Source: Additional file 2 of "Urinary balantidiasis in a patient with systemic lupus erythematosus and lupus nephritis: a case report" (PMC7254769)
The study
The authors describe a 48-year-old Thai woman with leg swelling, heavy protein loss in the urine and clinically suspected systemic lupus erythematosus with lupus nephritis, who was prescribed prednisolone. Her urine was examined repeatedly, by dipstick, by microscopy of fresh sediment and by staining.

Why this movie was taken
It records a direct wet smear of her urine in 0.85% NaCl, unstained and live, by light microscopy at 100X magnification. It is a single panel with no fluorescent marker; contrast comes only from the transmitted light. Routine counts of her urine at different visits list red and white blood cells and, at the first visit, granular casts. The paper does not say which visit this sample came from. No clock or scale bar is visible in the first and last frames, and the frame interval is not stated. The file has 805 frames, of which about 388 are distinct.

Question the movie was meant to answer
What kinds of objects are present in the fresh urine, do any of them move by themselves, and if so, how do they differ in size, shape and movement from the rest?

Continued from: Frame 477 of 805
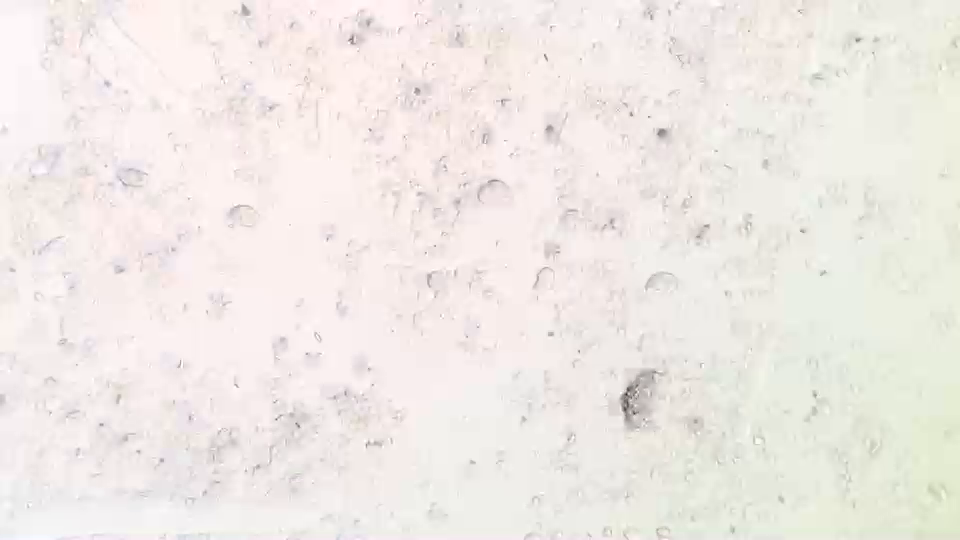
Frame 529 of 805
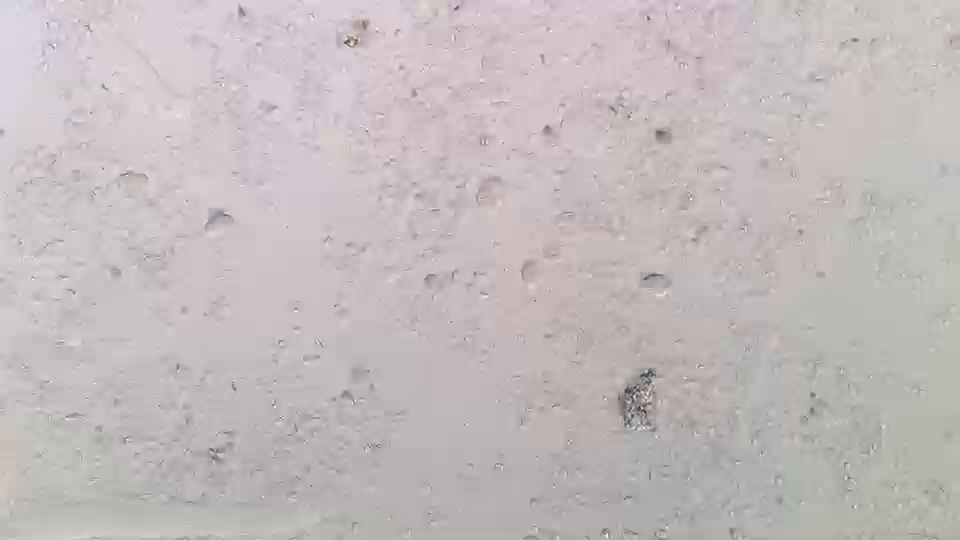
The cell in the clear area has kept gliding as well as rotating. It slides steadily away from the dense granular fragment by well over half a body length, while that fragment and the small bodies share only a slight drift. Two intervals of sustained travel in much the same direction suggest it is no longer firmly held, so restraint by glass or sediment is partial and probably temporary.

The rightmost swimmer stays lying across but changes from a smooth, vesicle-filled oval to a dome with a notch along its lower edge. This change of profile without turning in the plane favours a roll about the long axis, though bending remains possible. The central cell rises anticlockwise from tilted to nearly upright. The slender one lies across midway, then swings upright within a short stretch. The cell near the left-hand ribbon hardly turns.

Unresolved cilia on a kidney-shaped, Colpoda-like body would explain gliding, turning and rolling together. The last fading reflects image quality, not lysis.

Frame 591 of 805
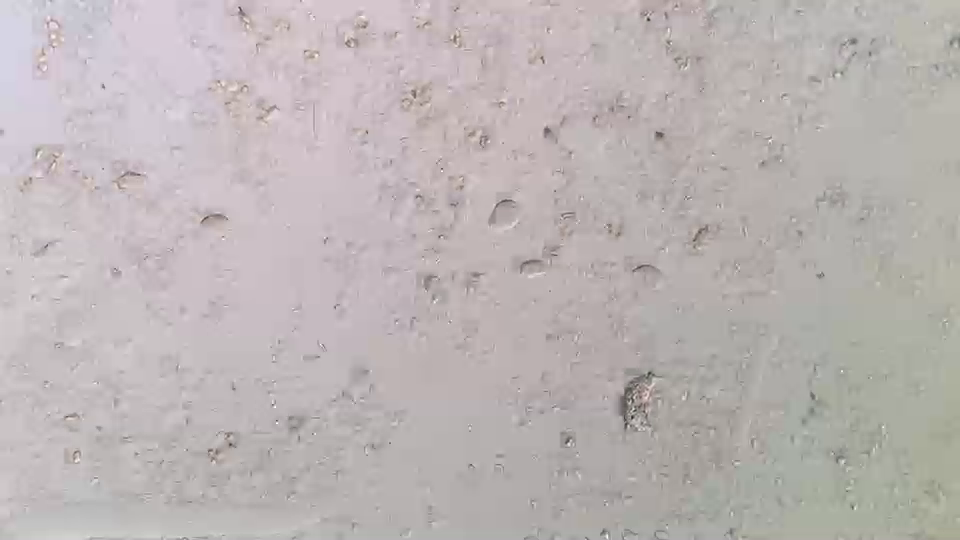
The travelling role passes from one larger cell to another. The central cell now moves toward the slender one by about two thirds of a body length, mainly from midway on, while the dense granular fragment stays put. As it travels, it turns anticlockwise from upright to lying across and then leans the other way. Meanwhile the cell in the clear area, which had been gliding, nearly stops with its lower edge against a dark speck that keeps its place in the sediment. The small indentation there is at least partly this contact, not clearly the body's own notch. My suggestion that it was no longer firmly held therefore looks premature: cells probably make and lose contact with glass or sediment repeatedly, or vary their unseen ciliary beating.

The slender cell turns nearly three quarters of a circle without changing sense, anticlockwise from near upright through across and upright to across again. The rightmost one becomes steeper, then lies across. The cell by the left-hand ribbon keeps its orientation but shows a more angular, notched outline, which fits slow rolling, though bending is possible.

Colpoda-like ciliates remain plausible but unproven. The hollow-looking crescents at the end come from changed lighting, not rupture.

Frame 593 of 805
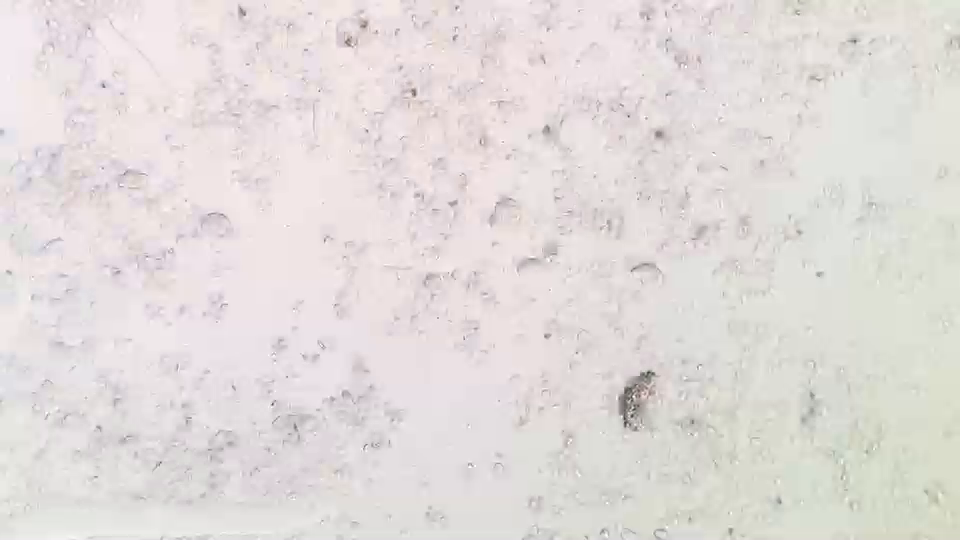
The larger cells show no detectable movement over these two frames: the central, slender and rightmost ones, the one in the clear area and the one near the left-hand ribbon all keep their positions and orientations, as does the dense granular fragment. At the slow turning rates seen so far, this is too short a stretch to show rotation, so it does not mean the cells have paused.

The lighting jumps abruptly, and the cell in the clear area, which had looked like an empty crescent, regains a nearly complete rounded outline in the same place. That supports the earlier reading that the crescents came from lighting rather than rupture, since a burst cell would not restore its edge. Small bodies also reappear around it all at once, too suddenly and widely to be newly arrived blood cells. The evidence for Colpoda-like ciliates is unchanged.

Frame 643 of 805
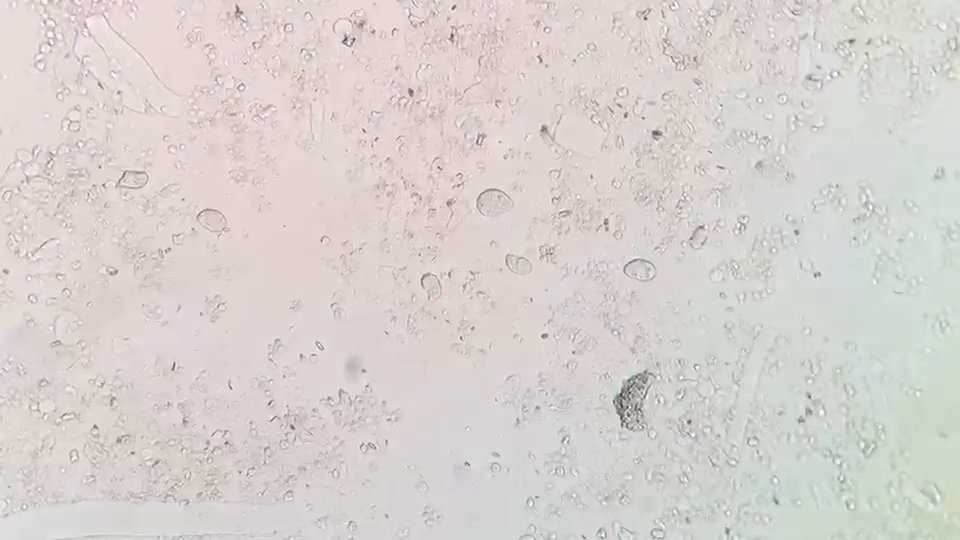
The central and slender cells are the main ones driving their own rotation. The central cell stands nearly upright at first, then leans and swings anticlockwise through more than a quarter turn until it lies almost across. As it does so it slips back nearly half a body length, away from the slender cell it had approached, so its travel is not a sustained run. It ends broader and egg-shaped, as a flattened, lopsided body would if it rolled while turning. The slender cell rises anticlockwise from lying across, stands steeply for much of the interval, then leans over obliquely with a notch in its upper edge.

The rightmost swimmer stays lying across, while the cell in the clear area, the one near the left-hand ribbon and the smaller oval hardly turn. Activity therefore remains individual, perhaps limited by contact with glass or sediment.

Whole outlines and vesicles return as focus and exposure recover, so these cells were never ruptured. The small bodies resolve in place as rimmed discs, compatible with red cells. Cilia remain unresolved, so Colpoda-like is still an inference.

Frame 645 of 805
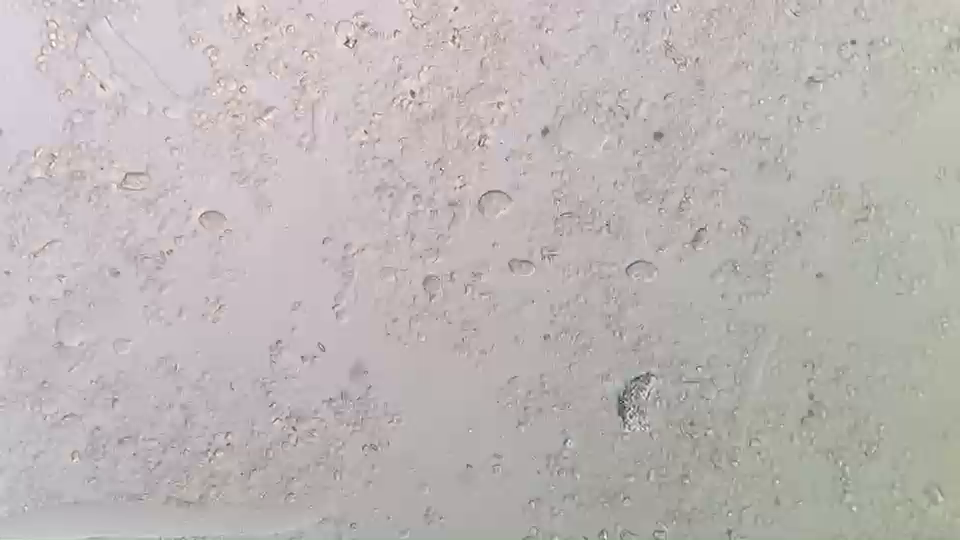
The larger cells make no clear movement over these two frames. The central and rightmost swimmers, the one in the clear area and the one near the left-hand ribbon keep their positions and orientations, and so does the dense granular fragment. The slender cell alone looks flatter and lies more squarely across, with its upper notch less sharp. It has been the fastest rotator, so it may have turned a little further, but a lighting jump at the same moment redraws every edge and could account for much of this change. So short a stretch says nothing about whether the others have paused.

Small bodies and the ribbon at the far right lose their rims all at once, and the swimmers' lower edges and vesicles fade too. Blood cells, casts and swimmers would not all break down together within a frame or two, so this is optical rather than lysis. The case for Colpoda-like ciliates is unchanged.

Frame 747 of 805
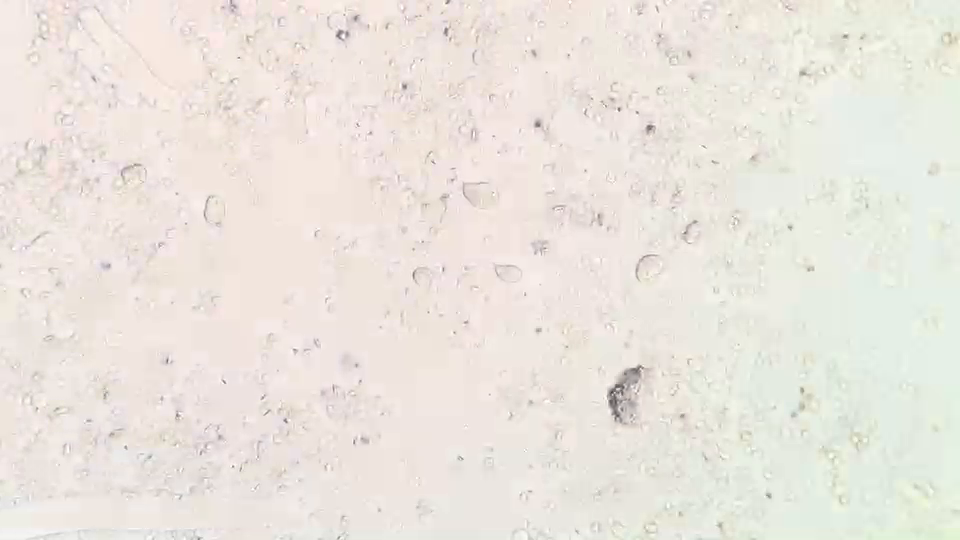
The larger cells drive rotation throughout this longer stretch, and three neighbours each hold one sense while the dense granular fragment only drifts slightly. The central cell makes roughly a half turn anticlockwise, from lying across through upright to across again, and its smooth egg shape gives way to an angular, pear-like profile, though poor image detail exaggerates the corners.

The rightmost swimmer goes the other way, clockwise through most of a full turn, its narrow end passing up, over and down. It swings out by most of a body length and comes part of the way back. The slender cell turns anticlockwise through about a full circle while its body follows a small loop. Turning combined with looping is what an asymmetric swimmer produces when its cilia push steadily but contact with glass or sediment keeps it from running straight; cilia remain unresolved.

The cell in the clear area stays across, then swings upright late, so its quiet spell was another pause. The granular oval beside the rightmost swimmer still only drifts. Firm, kidney-like bodies that restart after pauses remain compatible with Colpoda-like ciliates, but this does not identify them. Fading at the far right is optical.

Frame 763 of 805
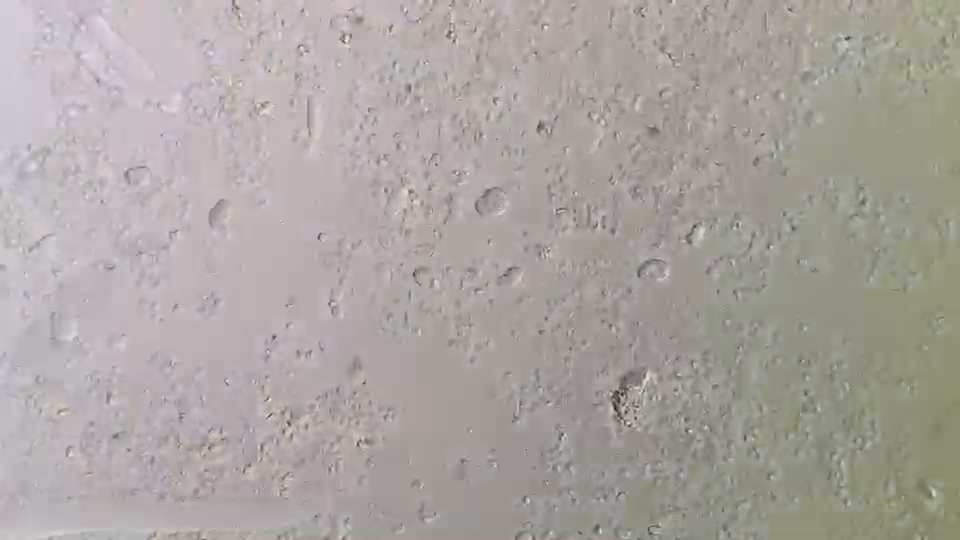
The larger cells keep rotating under their own drive, and neighbours again turn in opposite senses within a short stretch. The central and slender cells swing anticlockwise from lying across to tilted, while the rightmost swimmer turns clockwise from steeply tilted to lying across. The dense granular fragment shares only a slight drift, so neither flow nor slide movement explains these turns. The central cell also loses its angular, pear-like profile and looks rounder, as a lopsided body would if it rolled, though the changed light contributes.

The cell in the clear area leans a little clockwise, but much of this coincides with an abrupt lighting change that shades half its body. The one near the left-hand ribbon holds its orientation. None makes a clear run, so contact with glass or sediment probably still limits travel.

The raised, shaded look of cells and sediment is optical and shows no swelling. Cilia remain unresolved, so Colpoda-like is still an inference.

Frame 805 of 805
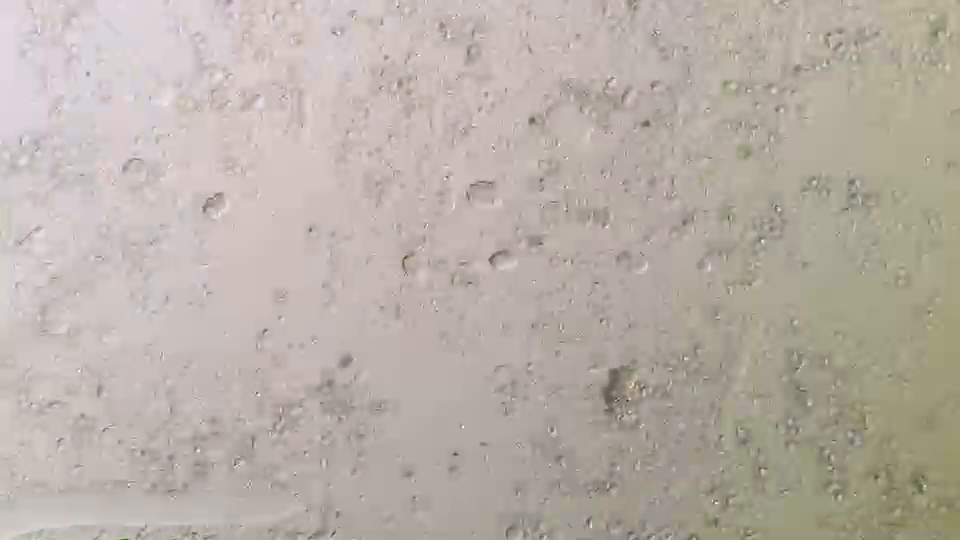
The larger cells are still propelling themselves in the last frames, so they stayed alive throughout the recording. The central cell again sets the pace: it swings anticlockwise from tilted through upright and ends lying across, well over a quarter turn at a fairly steady rate. The slender cell rises to upright and then lies obliquely again, while the cell in the clear area leans slightly clockwise. The dense granular fragment and its surrounding sediment share only a slight drift, and no swimmer makes a clear run. The rightmost swimmer's fading and the central cell's blocky outline at the end come from poor image detail, so they do not show death or bending.

Over the whole movie, two populations separate: passive objects, most settled and a few drifting freely, probably mostly blood cells; and six larger, firm-edged, often kidney-shaped cells that rotate, pause, sometimes reverse and occasionally glide. The central cell has made more than three turns, all anticlockwise, and the rightmost about three, mostly clockwise. This fits ciliates. The side notch looks Colpoda-like, but Balantioides coli, the ciliate that parasitises humans, is not excluded without resolved cilia or a mouth, and motility alone cannot separate urinary infection from contamination.

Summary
Damaged glomeruli can leak blood cells and protein into urine. Here the sediment holds many small passive bodies, probably mostly blood cells, pale ribbons that may be casts or mucus, and a dense granular fragment. Among them, six larger cells move themselves. By frame 73 they were turning, and by 133 neighbours turned in opposite senses, which flow or slide movement cannot explain. Notched, bean-like profiles came and went (clearest at 209–363), probably as flattened, asymmetric bodies rolled. The central cell made more than three turns, all anticlockwise, with a long pause around 271–401; the rightmost made about three, mostly clockwise; the slender one switched to clockwise after about 209 and back after 315, then stayed anticlockwise. Relative to the fragment, the slender cell moved about two body lengths by 315 and nearly three by the end. The cell by the left-hand ribbon moved about one between 161 and 315, and the cell in the clear area over one between 375 and 593. The central and rightmost cells ended near where they began. A few loose particles drifted slowly the other way from the clear-area cell's glide, so that glide ran against the weak current. Unseen cilia probably drive all this, with contact limiting travel. Activity continued to frame 805.

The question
Partly answered. The movie clearly shows two classes. Ribbons, the granular fragment and most small rounded bodies share one slow drift, and a few loose particles are carried by a weak current; one loose rod even turns slowly, but by far less than a full turn. The larger cells are three to four times as long as the commonest small bodies, firm-edged, oval to kidney-shaped, and contain vesicles. They rotate repeatedly, roll, pause and sometimes glide. Frames 73–133 best show self-movement, 209–363 the shape, and 427–529 gliding. Size alone is insufficient, because one granular oval only drifted. Absolute size is uncertain: 20–30 µm if the common small bodies are red cells, larger if they are white cells. The same study's 400X movie shows a similar notched cell turning while its sediment stays put; it spans about an eighth of the visible circle, roughly 55–70 µm if that is a usual 0.45–0.55 mm field. The authors label that cell Balantidium coli. Urinary B. coli has been described at about 61 × 51 µm with rapid rotary motion (PMC5343126), and urinary Colpoda as kidney-shaped at about 40 × 20 µm (PMC8229052). The side notch and slow turning here look Colpoda-like, while the 400X size would suit B. coli. No cilia or mouth are resolved at 100X, so the genus stays open, and infection cannot be separated from contamination.

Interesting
First, cells under the same conditions differ: the slender one travelled while the rightmost mainly spun. The central and rightmost cells also turn in opposite senses, and their notched profiles are mirror images (frames 271 and 301). Perhaps each is pressed to the glass by a different face, so the same beat turns them oppositely. I am confident of the difference, not the cause; deeper chambers and tracking with focus through the depth would test it.

Second, the swimmers stayed active in saline-diluted urine. If they are soil or freshwater ciliates, this implies tolerance of salt and urea; a gut parasite would meet a different challenge. Activity is certain, but its duration is unknown and its meaning speculative. Fresh catheter urine with container and saline controls, examined at 37 °C, would show whether they come from the patient.

Third, clear vesicles (frames 1, 209 and 363) could be food or contractile vacuoles. Their fading was optical, so function is unknown. High-magnification timed imaging could reveal filling cycles, and fluorescent bacteria or red cells could test feeding. Silver staining and 18S rRNA sequencing would settle identity.

